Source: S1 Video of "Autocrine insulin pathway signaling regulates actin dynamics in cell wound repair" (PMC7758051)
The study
The authors use a pulsed laser to wound the surface of living syncytial Drosophila embryos (nuclear cycles 4-6, many nuclei in one shared cytoplasm), leaving the enclosing vitelline membrane intact, and film the repair. They test what transcription, translation and signalling do in it.

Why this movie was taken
It is part of the basic description of the wound model. All embryos express the calcium sensor GCaMP6s (grey, brighter when calcium rises). Four panels: A, no injection; B, buffer; C, the calcium chelator BAPTA injected outside the cell, into the perivitelline space between plasma and vitelline membranes; D, BAPTA injected inside the embryo. (The caption letters buffer as D; the frame label shows B.) Under each panel is a smoothed intensity profile from a 10-pixel-wide strip across the wound area, grey band 95% CI; profile left to right is image top to bottom. Vertical axes differ between panels. Images are confocal projections; the first frame is unwounded (UW), then every 15 s for 5 min and every 60 s to 1800 s. The laser target was about 16 µm across; no scale bar.

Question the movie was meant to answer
Does calcium change after a laser wound, when and where, and does chelating calcium outside or inside the cell make a difference?

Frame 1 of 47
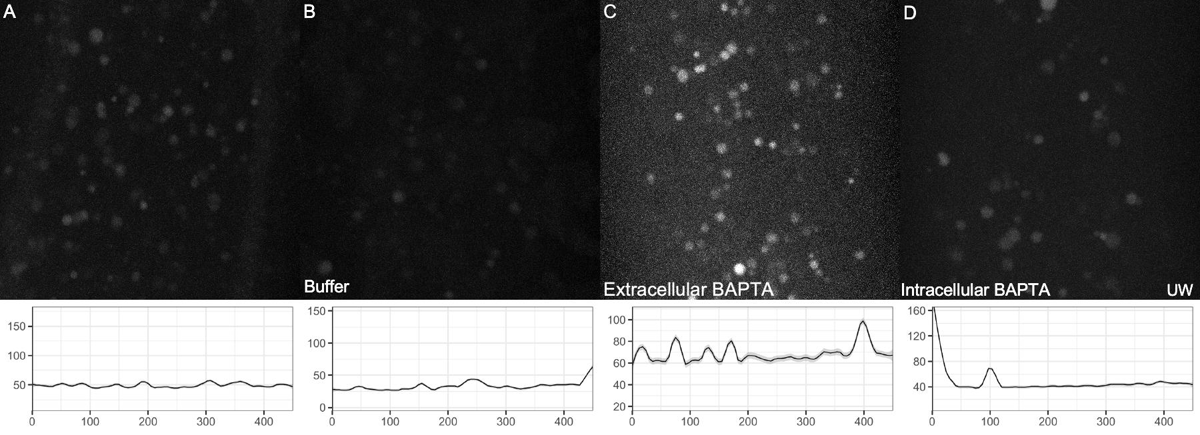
Each panel shows the surface of one Drosophila embryo that is still a single giant cell. At nuclear cycles 4-6 its nuclei share one cytoplasm and mostly lie deep in the interior, so the surface is plasma membrane over an actin-rich cortex and yolky cytoplasm. A resting cell pumps calcium out and into the endoplasmic reticulum, keeping cytosolic calcium near 100 nM, while the perivitelline fluid outside is expected to hold far more. A hole in the membrane should let calcium run down that gradient, and in other wounded cells this influx triggers vesicle fusion and cortical actomyosin repair. BAPTA placed outside should remove the source; placed inside, it should buffer whatever enters or is released from stores.

All four embryos are unwounded and at rest: GCaMP6s is dim and roughly even, with profiles near 50, 30, 65 and 40 and no focus of raised calcium. The scattered round bodies are probably autofluorescent yolk granules rather than nuclei or calcium sparks, and they account for the isolated peaks, including the one at the strip's edge with intracellular BAPTA. The extracellular-BAPTA embryo looks brighter and grainier, but display scaling and sensor level could explain that, so each embryo is best judged against its own baseline.

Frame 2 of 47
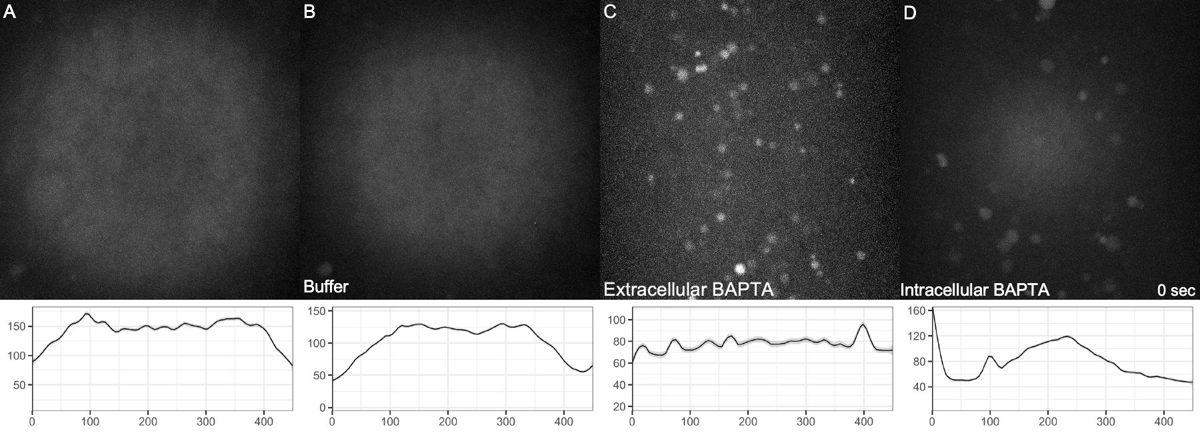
Wounding has let calcium flood into the cell, and by the first image after the laser it has already spread widely through the shared cytoplasm. In the uninjected and buffer embryos, GCaMP6s rises about three- to fourfold (50 to 150, 30 to 125) across a broad disc, bright enough to mask the yolk granules. The flat top and slightly dimmer middle may reflect sensor near saturation and lost or bleached cytoplasm at the wound itself.

Chelating outside calcium nearly abolishes the response: the profile lifts only from about 65 to 80. This points to the perivitelline fluid as the main source, with the residue perhaps from incomplete chelation or internal stores. With BAPTA inside, calcium still reaches about 120 from 40, but as a narrower peak falling nearly to baseline at its flanks, as expected if entry persists while the buffer captures calcium as it spreads. Store release could still amplify the influx; this frame cannot separate them.

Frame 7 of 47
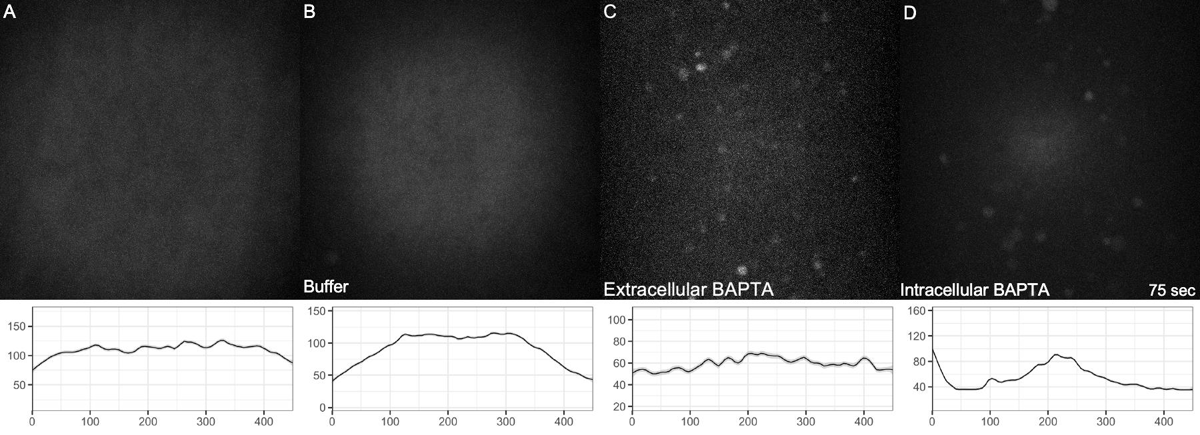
The wounded embryos stop gaining calcium within about half a minute, and the signal then begins to fall. With buffer, GCaMP6s climbs from about 125 to nearly 140 by 15-30 s while its flanks rise from 40 to 70, so calcium is still entering or spreading; by 75 s both are down, to about 113 and 40. The uninjected plateau slips from the start, 150 to 115, while the ends of its strip together gain at 15 s and then fall proportionally less, so its disc flattens as calcium probably diffuses outward. Pumping into the ER and out of the cell, and slowing entry as the hole is plugged, could both contribute; in wounded MCF7 cells the calcium peak coincides with hole closure (PMC7895973).

Intracellular BAPTA leaves a peak at the wound that reaches about 130 at 15 s and shrinks to 90. With extracellular BAPTA, the field-wide rise resolves from 15 s into a broad central hump about a fifth brighter than the cytoplasm above and below it (about 68 over 56). The hump is absent before wounding and shows between the granules, so it is probably a weak local calcium rise. The granules fade in both BAPTA embryos, so bleaching probably accounts for some of the decline; the fall is not purely calcium clearance.

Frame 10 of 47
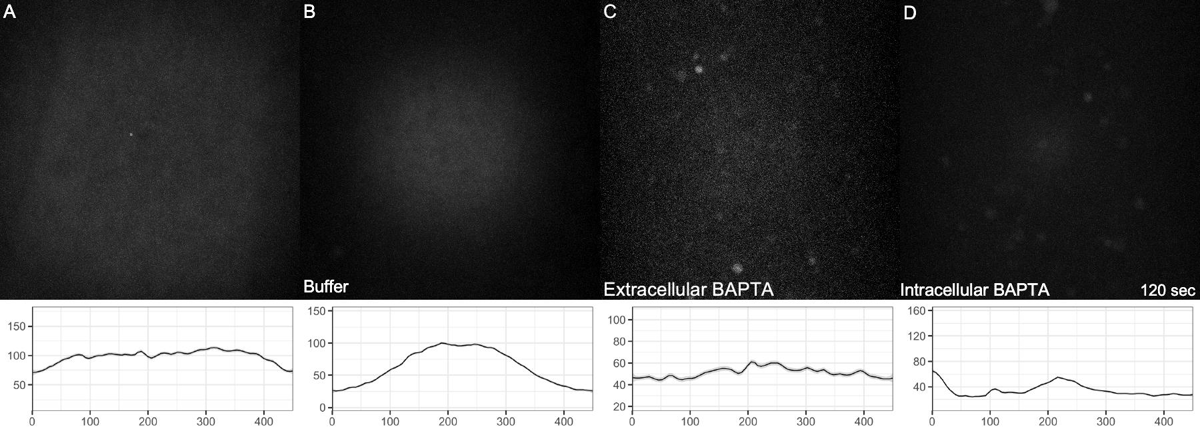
The embryos are now clearing calcium from the outside inward, fastest at the margins of the response. In the buffer embryo the broad plateau contracts into a rounded dome: the centre slips only from about 113 to 100, while the flanks fall from 40 to 25, slightly below their pre-wound level. Diffusion alone would widen the disc, so ER and plasma-membrane pumps are probably removing calcium faster than it arrives at the edges, perhaps with some still leaking in at the wound. GCaMP6s' steep calcium dependence would exaggerate this, because a near-saturated centre dims late.

The uninjected embryo declines more evenly, 115 to 103, and remains broadly raised. Intracellular BAPTA loses its local peak faster, 90 to 55, consistent with chelator capturing calcium as entry wanes. However, its flanks drop below baseline and the granule at the strip's edge also fades, so bleaching contributes. With extracellular BAPTA, the faint hump persists on a falling background.

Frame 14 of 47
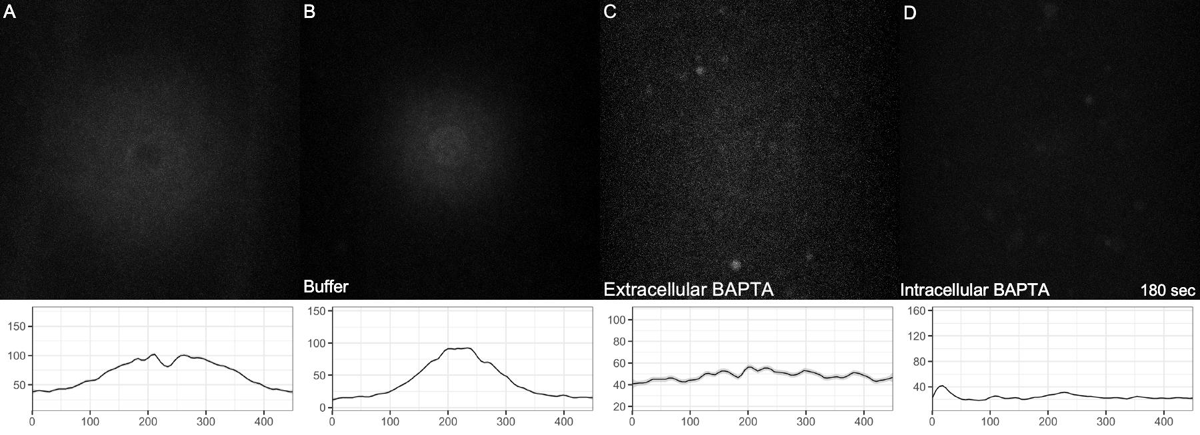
The uninjected embryo now clears calcium from the outside inward too, about a minute behind the buffer embryo, so its earlier even decline was probably a delay rather than a different mechanism. Its flanks fall from about 72 to 38, below the pre-wound 50, while GCaMP6s beside the wound stays near 100. The buffer embryo's dome narrows while its peak slips only from 100 to 92. A continuing leak at the wound, opposed by pumps all around it, would confine calcium this way, although sensor saturation could also hold the centre up.

As the surrounding signal shrinks, both wounds emerge as discrete bodies inside a smooth halo, but differently. The uninjected wound is a dim core (about 80) inside a slightly brighter rim, whereas the buffer wound is a filled, speckled disc with a sharp margin. In a separate buffer embryo carrying an actin marker, an actin ring is closing on a dark core during these same minutes, so rim and margin probably lie near the wound edge. The uninjected core may lack sensor, through bleaching or displaced cytoplasm, so it need not be low in calcium; the filled buffer disc could be further along in repair.

Intracellular BAPTA's peak is nearly gone (55 to 30, over about 23), whereas the extracellular-BAPTA hump keeps its contrast.

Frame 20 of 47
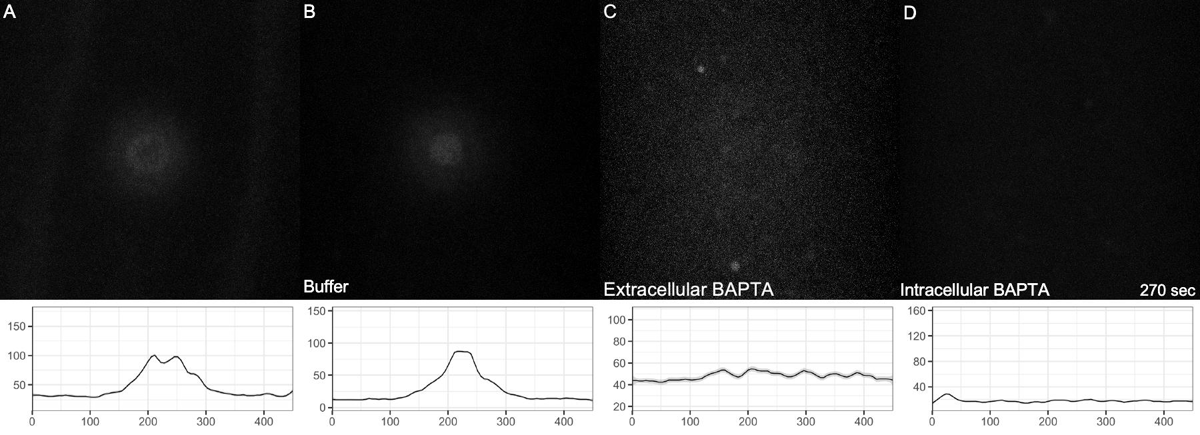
The uninjected and buffer embryos have now confined raised calcium to the wound and a narrow halo around it. The response roughly halves in width, mostly by 240 s, while GCaMP6s at the uninjected rim holds near 100 and the buffer peak slips only from 92 to 87. Bleaching cannot explain such selective loss. A small continuing leak or local store release, balanced by pumps that capture calcium within a short distance, probably would. Sensor saturation is a weaker explanation now, since the rim sits steadily below its early level, though a local build-up of GCaMP6s could also contribute.

The uninjected rim draws inward by about a fifth and the dim core partly fills (about 80 to 90); the sharp buffer disc shrinks slightly too. In a separate buffer embryo with an actin marker, the actin ring all but fills its core over these same 90 s, so a closing wound edge is the likeliest reading, though no membrane or actin marker shows it here. In this embryo type annexin B9 reaches wounds within 3 s (PMC9497110), so a calcium zone this late would sustain repair rather than start it.

Intracellular BAPTA leaves no peak by about 240-255 s, while the extracellular-BAPTA hump stays broad, about a fifth above its surroundings, and does not condense onto the wound.

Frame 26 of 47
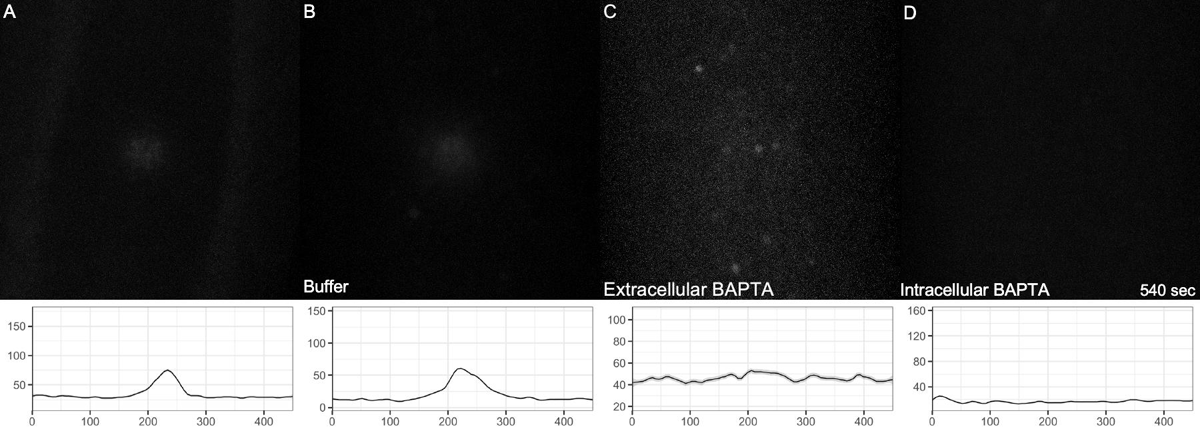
The uninjected and buffer embryos are now losing the calcium pool that persisted at the wound, after holding it for several minutes. In the uninjected embryo the halo shrinks first, while GCaMP6s at the wound stays near 95-100 until 480 s and then drops to about 75. The buffer embryo fades more gradually, 87 to 60; its sharp-edged disc blurs from about 420 s into a soft, slightly wider glow. Both backgrounds stay flat (about 30 and 12), so general bleaching is unlikely to explain this. A halo needs continuing supply, so its loss suggests the leak or store release is waning, as expected if the barrier is being restored.

The uninjected rim and dim core merge into one small, patchy spot. In a separate buffer embryo with an actin marker, the ring has become a compact filled patch that only starts to fade near 540 s. The calcium pool therefore probably outlasts closure of the actin ring, and its decline may belong to the stage when the cortex is rebuilt; this is a match of timing between different embryos.

Intracellular BAPTA stays flat. With extracellular BAPTA, granules reappear near the wound, but the broad hump between them remains almost a fifth above the cytoplasm on either side, so a weak local calcium signal persists there longer than with chelator inside.

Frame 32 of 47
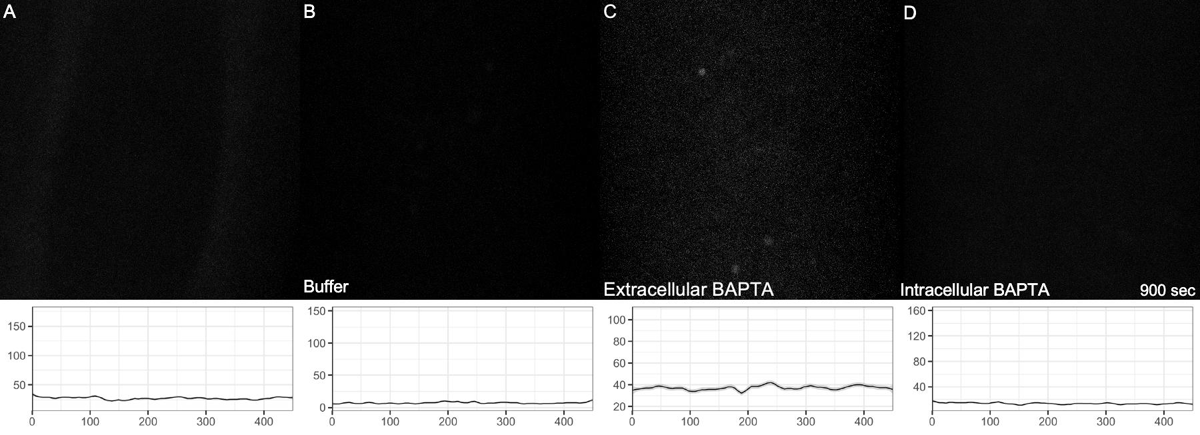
The uninjected and buffer embryos finish clearing calcium from the wound, and neither keeps a detectable local source. Above its surroundings, the uninjected GCaMP6s peak drops from about 45 units to 25 by 600 s and 15 by 660 s; the buffer peak falls mainly between 600 and 660 s (about 35 to 15). Both are almost gone by 780 s and flat at 900 s. The sensor releases calcium within seconds, so this minutes-long decay probably reflects supply at the wound dropping below what the pumps remove. Final resealing would explain that, though emptied or shut-off stores could too. In a separate buffer embryo with an actin marker, the filled actin patch disperses over the same minutes and is near background by 720 s, so calcium loss coincides with dismantling of the repair structure rather than ring closure. GCaMP6s' steep response may also hide a small leak.

Backgrounds now lie well below pre-wound values, probably through bleaching, so the flat profiles show loss of the local excess, not proven resting calcium.

Intracellular BAPTA stays flat. With extracellular BAPTA, the broad hump outlasts the fading central granules, so they do not account for it; it weakens after 720 s and is barely distinguishable by 840 s, about when the other two wounds fall silent.

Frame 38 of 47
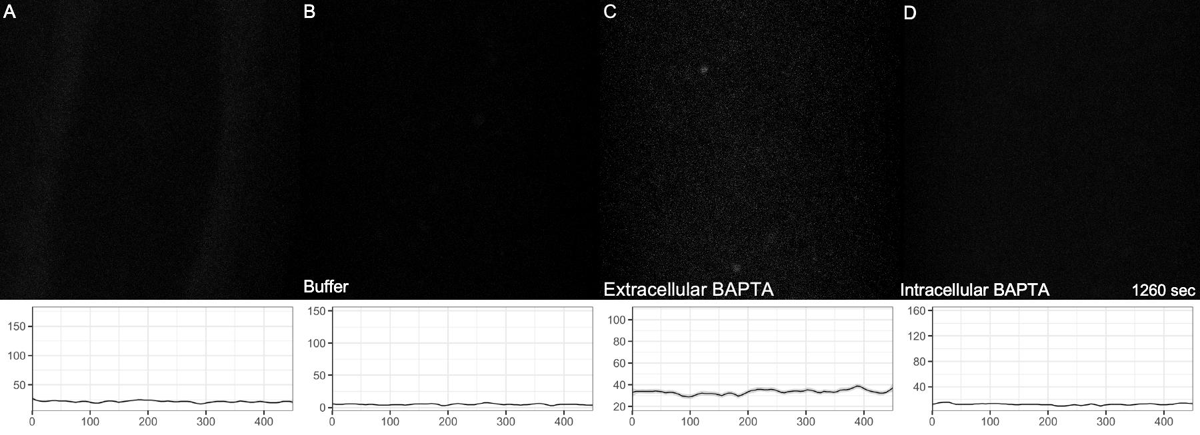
None of the embryos restarts calcium signalling at the wound between 900 and 1260 s. In the uninjected and buffer embryos, GCaMP6s stays flat across the old wound site, with no renewed peak, ring or spreading wave, so the response looks like a single episode. A wound that reopened would be expected to flood again, so this supports a lasting barrier, although bleached sensor could miss a small leak. Cortical remodelling may still be under way, but it no longer needs a calcium rise large enough to detect here.

All four profiles sink slightly and evenly (uninjected from about 27 to 21, extracellular BAPTA from 37 to 33), more like slow bleaching than calcium still being cleared. With extracellular BAPTA, the earlier hump has all but gone: the wound region stands only a few per cent above the cytoplasm on either side, and the bumps left in the strip are no larger than ripples elsewhere, so they are not evidence of calcium entry. Intracellular BAPTA remains flat.

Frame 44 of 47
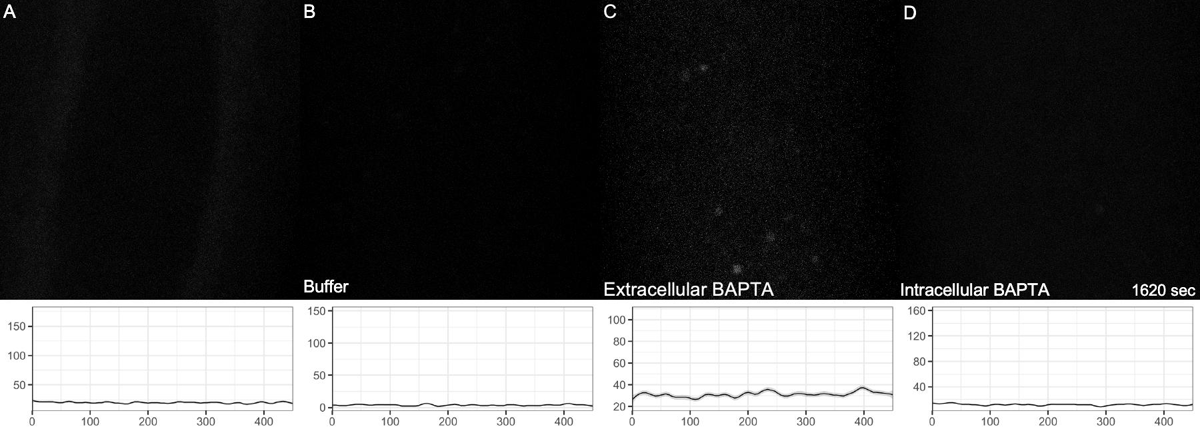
All four embryos stay quiet from 1260 to 1620 s, with no renewed calcium rise at the old wound. GCaMP6s stays flat in the uninjected embryo (about 20), with buffer (about 4) and with intracellular BAPTA (about 12), which extends the case for a single episode followed by a lasting barrier. Bleached sensor could still miss a small leak.

The clearest change is in the extracellular-BAPTA embryo, where several more round granules appear away from the wound centre, mostly after 1500 s, while the background slips from about 33 to 31. Each persists for minutes without spreading, unlike a calcium spark, so these are probably yolk granules drifting into the imaged layer as the cytoplasm shifts. One also appears faintly with intracellular BAPTA, and a few dim ones drift through the buffer embryo.

A small central bump with extracellular BAPTA comes and goes in the strip, but the bump nearer the strip's end is as large and the wider wound region is almost level with its surroundings, so it does not show calcium entry.

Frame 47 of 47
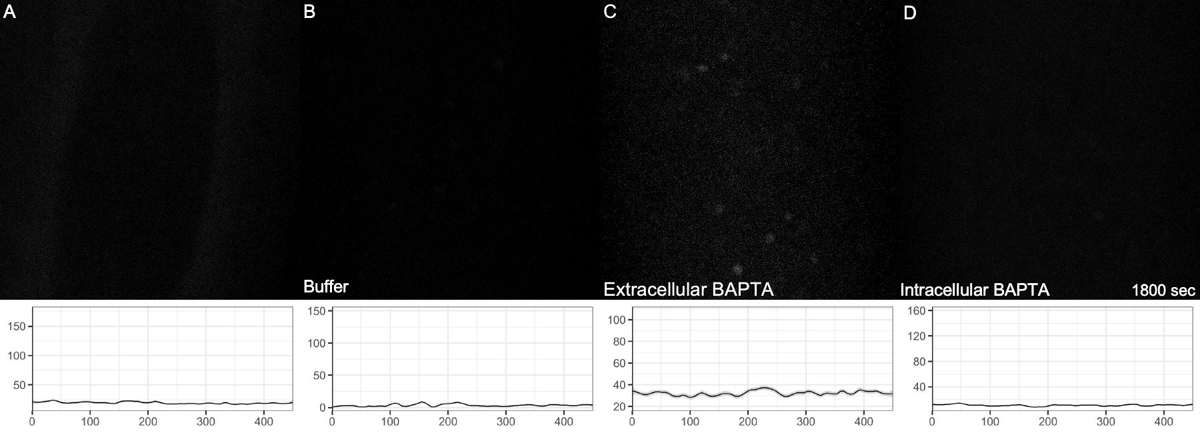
All four embryos remain quiet to 30 minutes, with no renewed calcium rise at the old wound, so the calcium response was a single episode within this movie. GCaMP6s stays flat without injection (about 20) and with intracellular BAPTA (about 12). A few faint granules and ripples of only a few units appear with buffer, and more granules come into view with extracellular BAPTA; they stay round and do not spread, so drifting yolk remains likelier than calcium release. The extracellular-BAPTA strip shows a small central bump (about 37 over 32), but the wound region as a whole is level with the cytoplasm on either side, so it is not a signal.

Taken together, the embryos point to the perivitelline fluid as the main calcium source, with chelator inside restricting spread and shortening the rise. Chelator outside leaves a weak, broad local rise that fades on much the same schedule as the untreated response. The roughly 10-13 minute local signal in the uninjected and buffer embryos probably tracks a waning leak or store release that outlasts closure of the actin ring seen in other embryos. Calcium alone does not show whether either BAPTA-treated embryo repaired its membrane or cortex.

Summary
Each syncytial embryo is one giant cell whose plasma membrane holds back the calcium expected in the perivitelline fluid. At rest, GCaMP6s was dim in all four. By the first post-wound image it had risen three- to fourfold across a broad disc in the uninjected and buffer embryos, peaking within about 30 s. Calcium then cleared from the outside inward, probably because pumps outpaced a waning supply. By 270 s it was confined to the wound and a narrow halo, as a rim around a dimmer core without injection and a sharp-edged filled disc with buffer. This local pool faded from about 8 minutes and was gone by 13-15 minutes, with no return by 30 minutes. Extracellular BAPTA allowed only a small rise (about 65 to 80), which became a faint, broad hump lasting about 13 minutes. Intracellular BAPTA allowed a strong but narrower peak that vanished by about 240-255 s. In a separate actin-marked buffer embryo, the actin ring fills its core by about 240-270 s and the patch disperses by about 720 s, so late calcium loss matches cortical remodelling better than ring closure. Bleaching contributed to falling backgrounds.

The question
Calcium rises immediately after wounding, spreads broadly, then retreats to the wound over minutes (frames 1-2, 10, 20, 26, 32). The movie answers when and where clearly, though 15 s sampling misses the onset and bleached sensor could hide small late leaks. Chelation matters in both places: outside, it greatly weakens the rise, pointing to external calcium as the main source, but leaves a weak local signal; inside, it narrows and shortens it (frames 2, 7, 10, 20, 26). This part is answered only partly. One embryo per condition is shown, baselines and axes differ, and the confidence bands need not reflect variation between embryos. Store release triggered by influx is not excluded, and the movie does not test whether repair needs calcium.

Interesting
1. Calcium persists as a rim around a dim core in the uninjected embryo (from about 150 s, merging into one spot by 420-480 s), but as a filled, speckled disc with buffer. The rim could mark leaky membrane or local store release at the wound edge; the core may simply lack sensor. The pattern is clear, but its cause is uncertain. Co-imaging GCaMP6s with a calcium-insensitive fluorophore, membrane and actin markers would test this.

2. The wound signal holds for minutes, then falls fairly quickly (about 480-660 s uninjected, 600-660 s buffer). The actin patch disperses over similar minutes in another embryo, long after its ring closed. Calcium supply may stop at a late sealing step, or be shut off as the cortex is rebuilt. I am moderately confident in the timing, but have only two calcium embryos. Adding a membrane-impermeant dye outside at successive times would show when the barrier closes.

3. The extracellular-BAPTA embryo still brightens, and a hump about a fifth above its surroundings stays at the wound until about 780 s, outlasting the intracellular-BAPTA signal. It never condenses onto the wound. Internal stores may contribute, or chelation was incomplete; a change in surface height is possible. I am fairly confident the hump is real, since it is absent before wounding and shows between granules, but not of its source. Blocking IP3 or ryanodine receptors, with and without external BAPTA, would separate these and test whether stores amplify the normal spread.

